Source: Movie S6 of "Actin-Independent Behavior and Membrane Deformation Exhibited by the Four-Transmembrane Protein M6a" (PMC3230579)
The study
The authors express M6a, a membrane protein abundant in the nervous system, in cultured cell lines and neurons. They examine cell shape, membrane behaviour and the movement of M6a molecules, and test what an anti-M6a antibody does to cells expressing it.

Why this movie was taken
It is the control for movies of cells that also express M6a. A living COS cell in culture was transfected with GFP-PH alone, with no M6a and no antibody or drug stated. GFP-PH is the GFP-tagged pleckstrin homology domain of rat PKB; it binds the signalling lipid PIP3 and is used here to make membrane ruffling visible. There is one panel, a greyscale fluorescence image in which brighter means more GFP-PH signal. The file has 200 frames of 242 by 300 pixels. No clock or scale bar is visible in the frames supplied, and the frame interval is not stated for this movie.

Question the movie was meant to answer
In a COS cell without M6a, where and when does GFP-PH-marked membrane ruffling occur, and how does it change over time?

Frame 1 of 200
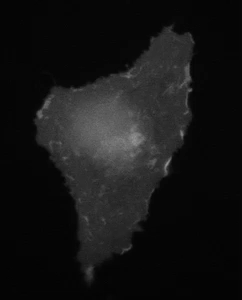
The system is a single spread COS cell, a fibroblast-like line, expressing GFP-PH. In cells generally, PI3-kinase makes PIP3 in the inner leaflet of the plasma membrane. PIP3 draws PH-domain proteins out of the cytosol and helps activate Rac, whose Arp2/3-driven actin networks push the membrane outward; where such a sheet fails to adhere, it lifts and folds back as a ruffle. With no M6a present, the cell shows what this machinery does on its own, the baseline for judging M6a's effect.

The cell already carries ruffle-like structures at several separate sites. GFP-PH is concentrated in short, curved ridges along the long convex side, at the blunt corner opposite and near the narrow tapering end, while the edge between them is dim and finely jagged, probably with small spikes or retraction fibres. No single broad leading edge dominates, so protrusive activity looks scattered rather than polarised. Fainter flecks over the flat lamella may be small dorsal folds or vesicles. The rounded central glow is probably unbound probe inside the nucleus and in the thick cytoplasm around it, and the brighter cluster beside it may be perinuclear endomembrane. A folded membrane also stacks more probe per pixel, so a bright ridge alone does not prove local PIP3 enrichment. One frame cannot show which ridges are moving.

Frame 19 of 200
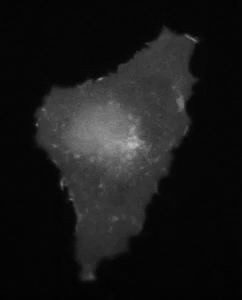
The cell makes short-lived ruffles at one stretch of its margin after another while its overall outline hardly changes, which supports the earlier reading of scattered, unpolarised activity. GFP-PH ridges fade from the blunt corner, appear along the concave edge of the broad arm by frame 5, strengthen on the convex side by frames 10 to 13, and curl at the narrow tip through frame 16.

On the convex side, two ridges that began at the margin later lie inside it, with dim, flat membrane beyond them. The membrane probably folded back and moved inward as actin flowed rearward, while new lamella extended outside. A small triangular flap opposite, seen at frame 13, shrinks back within a few frames, probably because it adhered poorly. Brief, local bursts of PI3-kinase and Rac activity could explain this pattern, but the probe cannot show which starts first.

At frames 18 and 19 the lamella, nuclear glow and perinuclear cluster all brighten together, by about 40% in all, so the brighter cluster reflects exposure rather than PIP3. The margins also blur, so some lost ridges may only be out of focus.

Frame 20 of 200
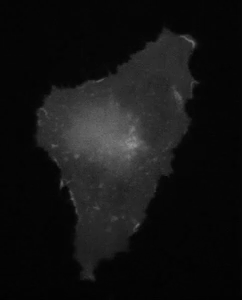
The cell keeps ruffling at several separate sites, and its outline barely changes. At the free end of the broad arm, the GFP-PH ridge lengthens from a short straight bar into an arc around the corner, probably as neighbouring membrane lifts into the same fold. On the convex side toward the narrow tip, a faint patch becomes a compact, hooked ridge just inside the margin. The older fold farther up that side persists inside the margin, consistent with a ruffle that has already folded back.

The perinuclear cluster, nuclear glow and lamella all dim together, by about a quarter, and keep the same proportions, so this is the whole image returning to its earlier brightness. It gives no evidence of PIP3 moving between endomembranes and the edge. The margins do sharpen, and refocusing may explain the thin lines now clearer along the concave edge and the side opposite the convex one, so only the ridges that changed shape are reasonable candidates for new ruffling.

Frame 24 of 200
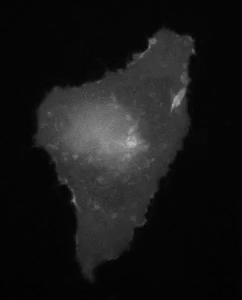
The cell completes a full ruffle on the convex side of its broad arm. As the older fold there fades, a thin GFP-PH ridge lengthens along the margin just outside it at frame 21. One frame later it is a broad, curved fold reaching inward, and by frame 24 it has narrowed into a bright spindle with flat membrane beyond it. This directly supports the earlier fold-back reading: the edge probably lifted, was carried inward by rearward actin flow and collapsed, while new lamella spread outside. Stacked membrane could explain much of its brightness without extra PIP3.

Activity also moves between sites. The arc at the arm's free corner breaks up, while a ridge on the arm's concave edge grows into a long line by frame 23, then shortens, leaving a bright knot and small flaps.

At frame 24 the whole cell brightens by about a quarter, cluster, nucleus and lamella alike, so the brighter cluster is not a redistribution of probe. Relative to the lamella, the spindle is already slightly dimmer than it was at frame 22.

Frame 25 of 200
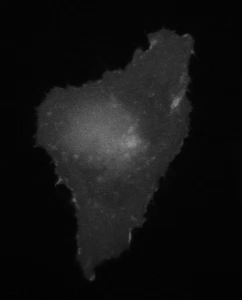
The cell shifts its ruffling toward the narrow end while the folds on the broad arm wind down. A thin GFP-PH ridge appears on the convex side near the tip, just past a small step in the margin whose own bright rim has faded, and the tip gains a bright cap. On the arm's concave edge the long ridge is gone, leaving dim, flat membrane and a weaker knot, so that fold probably flattened or was absorbed into the lamella.

Opposite the convex side, a small bump becomes a bright, pointed flap with curved edges, as if membrane were held at one adhesion while the edge beside it stayed back; a new small protrusion is also possible.

The whole cell dims evenly by about a fifth, back to its usual brightness, so the fainter perinuclear cluster means nothing for PIP3. Measured against the lamella, the spindle stays as bright as before, about 3.4 times the flat membrane, but covers a little less area. It is still a raised fold that is only starting to shrink, whereas the lost marginal ridges are real.

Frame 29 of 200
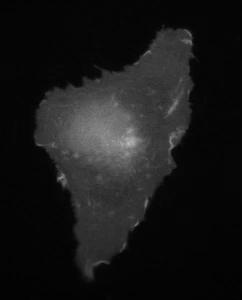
The cell runs a second full ruffle on the convex side, lower than the spindle and starting from quiet margin. A thin GFP-PH ridge lines the edge at frame 26, brightens at 27, then within one frame broadens inward, and by 29 it is an irregular looped fold with the margin notched beside it. Here fold-back comes with local edge loss, so new lamella does not always fill in at once. Actin-driven lifting followed by rearward flow would explain the sequence.

At the arm's free corner, an arc collapses into a compact knot at frame 28, and a fresh arc lies outside an inner bar at 29, suggesting repeated ruffling at one site. The pointed flap on the opposite side crumples against the margin, favouring weak adhesion. Short ridges now line the convex edge down to the tip, and the small step there smooths out.

The spindle narrows to a streak while the margins are sharp, making real flattening more likely than focus alone.

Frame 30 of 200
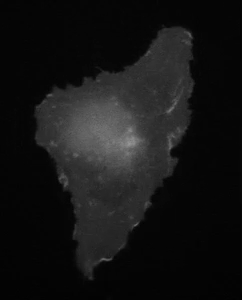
The cell keeps its existing folds nearly intact while small ridges start and stop elsewhere, so ruffling again turns over locally with little change in outline. On the convex side, the looped GFP-PH fold becomes more ragged but, relative to the lamella, is as bright as before, so it has not yet unstacked. The notch beside it persists and the small lobe below reaches slightly farther out; the edge has not refilled the gap. Toward the tip, some short ridges fade, while the one beside the tip brightens and extends along the margin.

The older spindle bends into a curved ridge with a faint line running inward from its lower end. It is still a raised or creased fold being reshaped, probably by cortical actin flow or tension, so the flattening I favoured at frame 29 is at best incomplete.

The crumpled flap opposite opens into a small loop. At the blunt corner, one ridge disappears and a short one appears farther along. Nucleus and lamella dim together by about a fifth, a change of the whole image, so a ridge that only looks weaker shows no PIP3 loss.

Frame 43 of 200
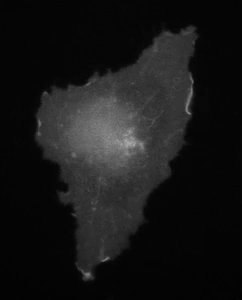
The cell takes the persistent fold on its broad arm apart while it starts new ruffles along the margin. The fold shortens and thins through frame 34, then drifts inward as a broken streak, leaving faint lines directed toward the perinuclear region by frame 39 and almost nothing by 42. This finally supports collapse and absorption, probably under rearward cortical flow. Similar lines lie where no fold was seen, so some may instead be tubular endomembrane or tension creases.

Outside the old fold, a long GFP-PH ridge forms by frame 32 and is gone by 37; another lines nearly the same stretch at 43. The edge there evidently becomes competent to ruffle again after a quiet period. On the concave edge, quiet at first, a bright flap rises at frame 34 and subsides by 39. A ridge on the convex side near the tip folds inward between 31 and 34, and the tapered tip itself then ruffles through 43.

The notch beside the looped fold becomes shallower, partly because the lobe below it retracts. On the opposite side, a dim, hooked protrusion grows from frame 39, showing that membrane can extend without a bright GFP-PH ridge, perhaps because it stays flat or carries little PIP3.

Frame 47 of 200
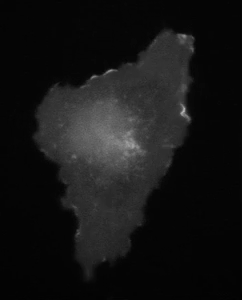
The cell folds back the margin that had just become active again on its broad arm, while new ruffles start elsewhere. The long GFP-PH ridge wavers at frame 44, and by 45 its upper part has opened into a wide, dim band that fades by 47. The lower part stays bright and kinks inward. The upper part probably fell flat while the lower sheet stayed upright. The dimming is consistent with membrane stacking supplying much of the ridge's brightness, although PIP3 loss could contribute. At the arm's free corner an arc condenses into a patch as the edge pulls back slightly, so ruffling here does not produce net advance.

Along the concave edge, spikes give way to smooth lobes, two of them rimmed with GFP-PH by frame 47, as if lamellipodia filled between the spikes. On the opposite side, membrane closes the gap beside the hooked protrusion by 45, without a bright ridge. A ridge below it peaks at 45 to 46 and shrinks to a knot. The tip's cap fades. Softer focus at 47 may hide fine lines and spikes.

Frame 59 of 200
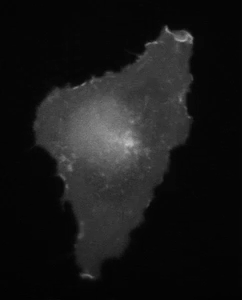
The cell ruffles on nearly every side, and along the concave edge activity shifts laterally. Two GFP-PH-rimmed lobes there join into one long ridge by frame 49, which breaks into small folds as patches appear closer to the arm's end by 51 to 53. Actin assembly or Rac activation may spread to neighbouring membrane, though independent bursts could look similar. The arm's free end is not simply the end of that movement: it carries its own ridge by 55, alongside a new one on the concave edge, and by 59 this has become a large looped fold.

The kinked convex ridge collapses into an inward patch by 49, then leaves branching lines that fade; new ridges rise farther up at 52 and again at 56 to 57, the last weak by 59. These lines again look like ruffle remnants. Below the blunt corner, a ridge brightens from 49 to 51, thickens inward and leaves a cluster of flecks still present at 59, perhaps crumpled membrane or macropinosomes; no closure is resolved. The edge below it pulls in, while the tip broadens and regains its cap.

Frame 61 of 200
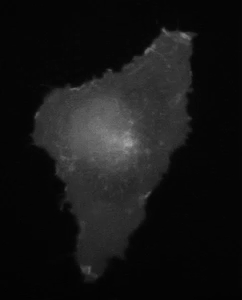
The cell folds back ruffles at several sites at once, and in two places flat membrane extends outside the fold. At the narrow tip, the thin GFP-PH cap becomes a broad patch at frame 60. By 61 the patch lies inside the margin, with a dim lip just beyond it. On the convex side of the arm, a bright patch beside a shallow notch fades and ends up farther inside as the notch fills. Both fit rearward flow of the fold while actin assembly renews the lamella. The dim lips could mean that stacked membrane supplies much of a ruffle's brightness, or that newly extended membrane holds little PIP3; one probe cannot separate these.

Near the arm's free end, the concave-edge ridge instead collapses into a knot as its margin retracts, so fold-back does not always bring regrowth. The looped fold beside it flattens to a bar with a small pointed flap outside. Lower on the convex side, a ridge brightens at 60 and thins by 61.

The flecks below the blunt corner lose some contrast but are still there, so they may be slowly relaxing crumpled membrane or vesicles losing PIP3.

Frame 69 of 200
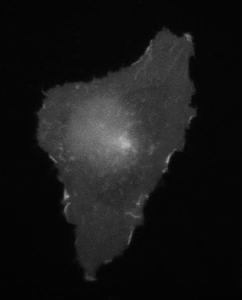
The cell shifts much of its ruffling onto the convex side, where one fold runs its full course. Low on that side, a thin GFP-PH ridge appears by frame 64, brightens through 66, and broadens inward at 68. By 69 it is a crease inside the margin, with flat membrane beyond it and a new ridge nearer the tip. This again fits rearward flow with renewed edge assembly; the next ridge could be spreading activation or an independent burst. Higher up, a long ridge comes and goes between 64 and 66.

On the opposite side, the hooked protrusion fills into a dim, pointed flap by 64, then shortens and gains bright ridges from 66; by 69 an arc rims a rounded lobe below. Here membrane extends before it becomes bright, as expected if brightness comes from folding, but also if PIP3 is made after extension.

The tip narrows to a stub as its patch disperses, and the blunt corner pulls in slightly after its ridge breaks up. The perinuclear cluster has tightened against the nucleus and now stands out more, at about 1.5 times the nuclear glow against 1.3 early on. Endomembrane is probably gathering there or binding more probe.

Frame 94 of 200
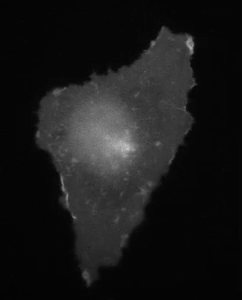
The cell reuses some stretches of margin for successive ruffles, suggesting that a site goes quiet and then recovers. On the side opposite the convex edge, separate GFP-PH ridges become one long, sinuous fold by frame 73. By 77 the fold is nearly gone and the margin has drawn inward. Dim membrane bulges back out by 81, and a new ridge starts on that bulge at 88 and lengthens by 94. It overlaps only the upper end of the earlier fold and extends toward the blunt corner, while the lower stretch stays quiet. Adhesion loss or local exhaustion of Rac-driven actin assembly could explain the pause.

The narrow tip cycles too. Its cap at 77 curls into a tight, bright fold at 80, with a dim lip outside it at 81, then crumples and disperses by about 88; a new cap follows at 92 and a patch at 94. Along the concave edge, thin ridges spread by 81 to 86, then give way to short spikes. Low on the convex side, another ridge rises by 87 and loops inward at 89.

At the arm's free corner, a bar curls into a dark-centred loop by 94, possibly a macropinocytic cup, though closure is not visible. Flecks persist below the blunt corner, and across the lamella they are about as numerous as before.

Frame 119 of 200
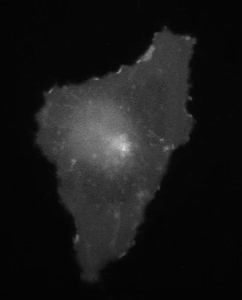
The cell turns a ring-shaped ruffle near its narrow end into a compact body inside the lamella, the best candidate so far for macropinocytosis. A short GFP-PH ridge on the low convex margin at frame 95 opens into a spiked cup at 97 and closes to a ring at 98. The ring rounds up and peaks in brightness at 99 to 100, keeps a dark centre through 101, and becomes a solid patch by 102. The patch then moves inward as flat membrane extends outside it, loses about half its excess signal by 106, and is nearly gone by 117. In other cells PIP3 probes also rise sharply once a circular ruffle has formed [PMC4179697], so a small macropinosome that soon loses its PIP3 is likely, though a collapsing fold is not excluded. The loop at the arm's free corner is gone by 98 with no such remnant, so a cup there now looks less likely.

Elsewhere the cell keeps cycling. The long fold opposite the convex side disappears by 98. The tip ruffles at 100 to 103 and again at 105 to 112, then quiets. A line of flecks inside the convex notch predates a small ridge there at 110 to 112, so that ridge is not their only source. The concave edge ruffles at 98, falls nearly quiet at 102, then regains ridges, ending with a broad fold near the arm's end. Activity still redistributes without polarising the cell.

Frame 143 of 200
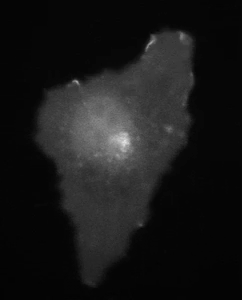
The cell folds ruffles into the lamella on both sides of its broad arm, and the concave margin later ruffles again. The broad GFP-PH fold on the concave edge lies just inside the margin by frame 123 and widens into a dim band by 127 as flat membrane extends beyond it. By 131 a long, thin line runs inward from the band; it shortens by 135 and branches by 137 while a new fold forms outside it by 139. On the convex side, a ridge that rises at 132 to 133 buckles inward as a bright patch at 134 and also breaks into branching lines by 138. This strengthens the ruffle-remnant reading for at least some inward lines, probably drawn out by rearward actin flow or cortical tension.

Lower on that side, membrane fills the notch by 127, and the flecks inside it gather into a compact patch that remains through 143. Crumpled membrane or a macropinosome could explain it. The tip ruffles from 121 to 132, then quiets.

The perinuclear cluster reaches about 1.65 times the nuclear glow, in sharp frames too, so probe or endomembrane is still gathering there. At 143 the margins blur strongly, so missing spikes and lines need not be lost.

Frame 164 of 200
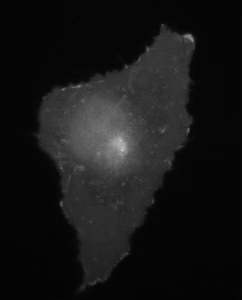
The cell continues to cycle its ruffles from site to site. On the concave edge, a GFP-PH fold near the arm's end gives way by frame 150 to a bright ridge slightly closer to the cell body, then the stretch falls quiet and turns spiky. Opposite the convex side, a ridge lengthens at 146 to 150 and fades as others line the blunt corner at 152 to 157. Spreading Rac or PI3-kinase activity could explain both, as could independent bursts. Low on the convex side, a long ridge at 153 folds inward at 154 and breaks up.

The compact patch inside the convex margin is an angular streak once focus returns. It creeps inward and dims slowly through 164, with no ring or lumen, which favours crumpled membrane over the macropinosome I allowed. Two long lines nearby also outlast the marginal ridges, fading to short remnants.

The pointed corner at the arm's end reappears as focus recovers, so the rounded shape at 143 was mostly blur; a ridge there at 159 to 161 becomes a corner fold by 164. The narrow tip ruffles at 149 to 152 and again from 157, broadens and reaches farther out, then is drawn into a slanted point.

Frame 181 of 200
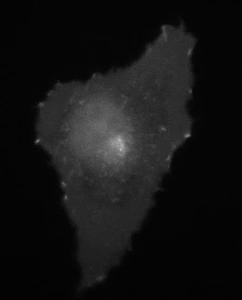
The cell draws its narrow tip into a thin tail while ruffles elsewhere keep cycling. From frame 165 the slanted point at the tip lengthens into a tail as the broad end of the tip retracts and ruffles beside it. The tail still joins the cell at 174; at 175 it has vanished and a bright bar lies just beyond the blunt tip, and by 176 a small foot joins the tip there again. The tail is probably membrane held at a distant adhesion, a retraction fibre, that broke or thinned below detection and was then retaken.

On the arm's convex side, a lobe bulges out by 175 with only patchy signal, gains a GFP-PH rim at 176 to 177 and leaves a bright knot at its corner by 181, so membrane again extends before it brightens fully. Small bright spots also mark the blunt corner. Adhesions may hold these points while cortical tension bunches the membrane, although brief PIP3 production could add signal.

At the arm's free end, the corner fold opens into a straight rim by 167, then breaks up. On the concave edge, a patch at 170 is followed by folds nearer the arm's end from 173, again suggesting lateral spread or independent bursts.

The patch inside the convex margin has stopped creeping inward, so it may be anchored; its persistence keeps a vesicle possible.

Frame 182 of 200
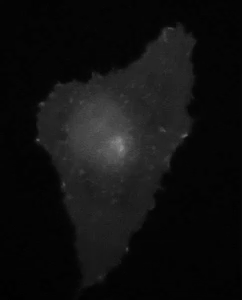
The cell keeps reshaping small folds at separate points on its margin, with almost no change in outline. At the arm's free end, a short GFP-PH bar becomes a hooked ridge curving around the corner, probably as neighbouring membrane lifts into the same fold. The knot at the corner of the convex lobe draws out into a short bar along the edge, so this membrane is still being remodelled rather than simply pinned there. A new bright point appears lower on that side, near the tip, where a small ruffle may be starting. The two spots on the blunt corner stay put, in keeping with local anchorage.

The nucleus, perinuclear cluster and lamella all dim together by about a fifth in this one frame, with their proportions unchanged, so this is a change of the whole image and says nothing about PIP3. Knots lost along the arm and flecks newly visible over the lamella are therefore weak evidence of PIP3 loss or new vesicles. The patch inside the convex margin stays in place, still without a visible lumen.

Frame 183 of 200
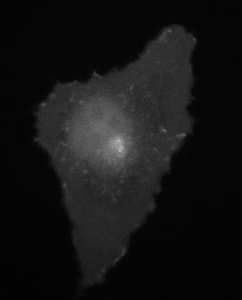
The cell turns the possible ruffle start near its narrow tip into a real one. The single GFP-PH point on the lower convex side is now a broken ridge running along the margin toward the tip. Lifting probably spread sideways through neighbouring membrane as actin assembly extended along the edge, although several small folds rising together would look similar.

At the arm's free end, the hooked ridge shrinks to a small spot and the jagged margin becomes smooth and rounded, consistent with the fold relaxing into the lamella. A separate bright point appears at the adjacent corner. The bar on the convex lobe now reaches slightly inward, perhaps as rearward flow begins to fold it back.

At the blunt corner, the lower spot fades to fine spikes, so my anchorage reading now holds only for the upper one. The perinuclear cluster and central glow brighten, but focus or image-compression changes could explain this, so they do not show PIP3 redistribution.

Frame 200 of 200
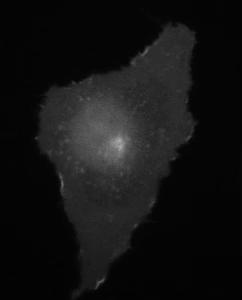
The cell ends the movie still ruffling locally, with no lasting leading edge, so without M6a this machinery keeps cycling but does not polarise the cell. On the concave edge, a long GFP-PH ridge appears at frame 187, is brightest at 188 to 189 and is gone by 191. Activity then builds at the arm's free end, into a large looped fold at 194 that narrows to an upright ridge at 197 and leaves a rounded margin at 200, when the concave stretch ruffles again. This supports local recovery, perhaps of Rac-driven actin assembly.

The narrow tip pushes its pointed foot outward and ruffles on it: a ridge at 187 brightens through 191, curls into a bright knot by 193 to 195 and fades, leaving a dim foot at 200 that reaches farther out than the tip did at the start. Low on the convex side, the ridge at 197 to 198 gives way to one closer to the tip, and below the blunt corner a knot at 194 is followed by a ridge farther down. Both could be lateral spread or independent bursts.

The patch inside the convex margin lengthens from 187, splits by 193 and is only faint flecks by 200, so the anchored vesicle I left possible now looks less likely than crumpled membrane relaxing.

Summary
A COS cell without M6a keeps lifting, folding and absorbing small ruffles around its margin. Rac-driven actin assembly probably powers this cycle. Whether PI3-kinase is needed is unclear: inhibitors block PDGF-induced ruffling in fibroblasts but not ruffling in macrophages or A431 cells [PMC4179697], and the movie reports only GFP-PH. Ruffles start as thin marginal ridges, and several broaden and move inward while flat membrane extends outside them (convex side, frames 21 to 24 and 64 to 69; narrow tip, 60 to 61), consistent with rearward actin flow. Others collapse into knots as the edge retracts (near the arm's end, 61). Folds leave streaks, lines or flecks that fade over tens of frames (24 to 43, 131 to 139, 143 to 200). The outline changes slowly: the spread area grows by about 9%, mostly at the tip, the edge opposite the convex side and the arm's end. The tip is drawn into a tail (165 to 174) and ends as a foot reaching farther out. Brightness jumps at 19, 24, 29 and 182 affect the whole cell and carry no PIP3 information. Beneath them the perinuclear cluster tightens against the nucleus and rises from about 1.3 to 1.7 times the nuclear glow, mostly by frame 150.

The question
GFP-PH-marked ruffling occurs at the narrow tip, convex side, concave edge, free end of the arm, blunt corner and opposite edge, and some site is active in every frame. The arm's free end and concave edge ruffle most, with bright signal on 20 to 25% of their margin at any time; the tip ruffles least, about 7%. Bright episodes last a median of 4 frames. Activity moves between sites without forming a lasting leading edge. It shifts laterally on the concave edge at 44 to 54, but around the whole margin there is no consistent direction of travel. Frames 1, 29, 61, 143 and 200 show the changing distribution; 21 to 24, 64 to 69 and 132 to 138 show ruffle cycles. The movie answers where and in what order clearly for this cell, but rates only in frames, because the interval is unstated. In the paper's companion movie S7, a cell with M6a shows no such bright marginal ridges before antibody; one cell each, at different image size, cannot establish M6a's effect.

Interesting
First, margins pause before ruffling again (convex arm, 32 to 35 then 43; opposite edge, 69 to 75 then 88 to 94, overlapping only in part). Local exhaustion of Rac signalling or loss of adhesion could cause this. I am fairly sure of the recurrence, unsure of the cause; edge kymographs with Rac and adhesion reporters, plus local optogenetic Rac activation, would test it.

Second, membrane sometimes extends while dim and brightens later (opposite side, 64 to 69; convex lobe, 175 to 181). Stacked membrane may supply much of the GFP-PH signal, or PIP3 may follow extension. I am moderately confident of the order. Ratio imaging against a uniform membrane marker, a PH mutant that cannot bind PIP3, and PI3-kinase inhibition would separate these.

Third, a cup closes to a ring that keeps a dark centre for about four frames, is brightest at 99 to 100, then becomes a patch that moves inward and dims by 117. Macropinocytosis is likely, with moderate confidence. Fluorescent dextran with fast three-dimensional imaging would show whether it seals.

Fourth, the perinuclear cluster's slow gain is measured even in sharp frames. Endomembrane may gather there or bind more probe; slow focus drift may add a little. A Golgi or recycling-endosome marker and the mutant PH domain would tell these apart.

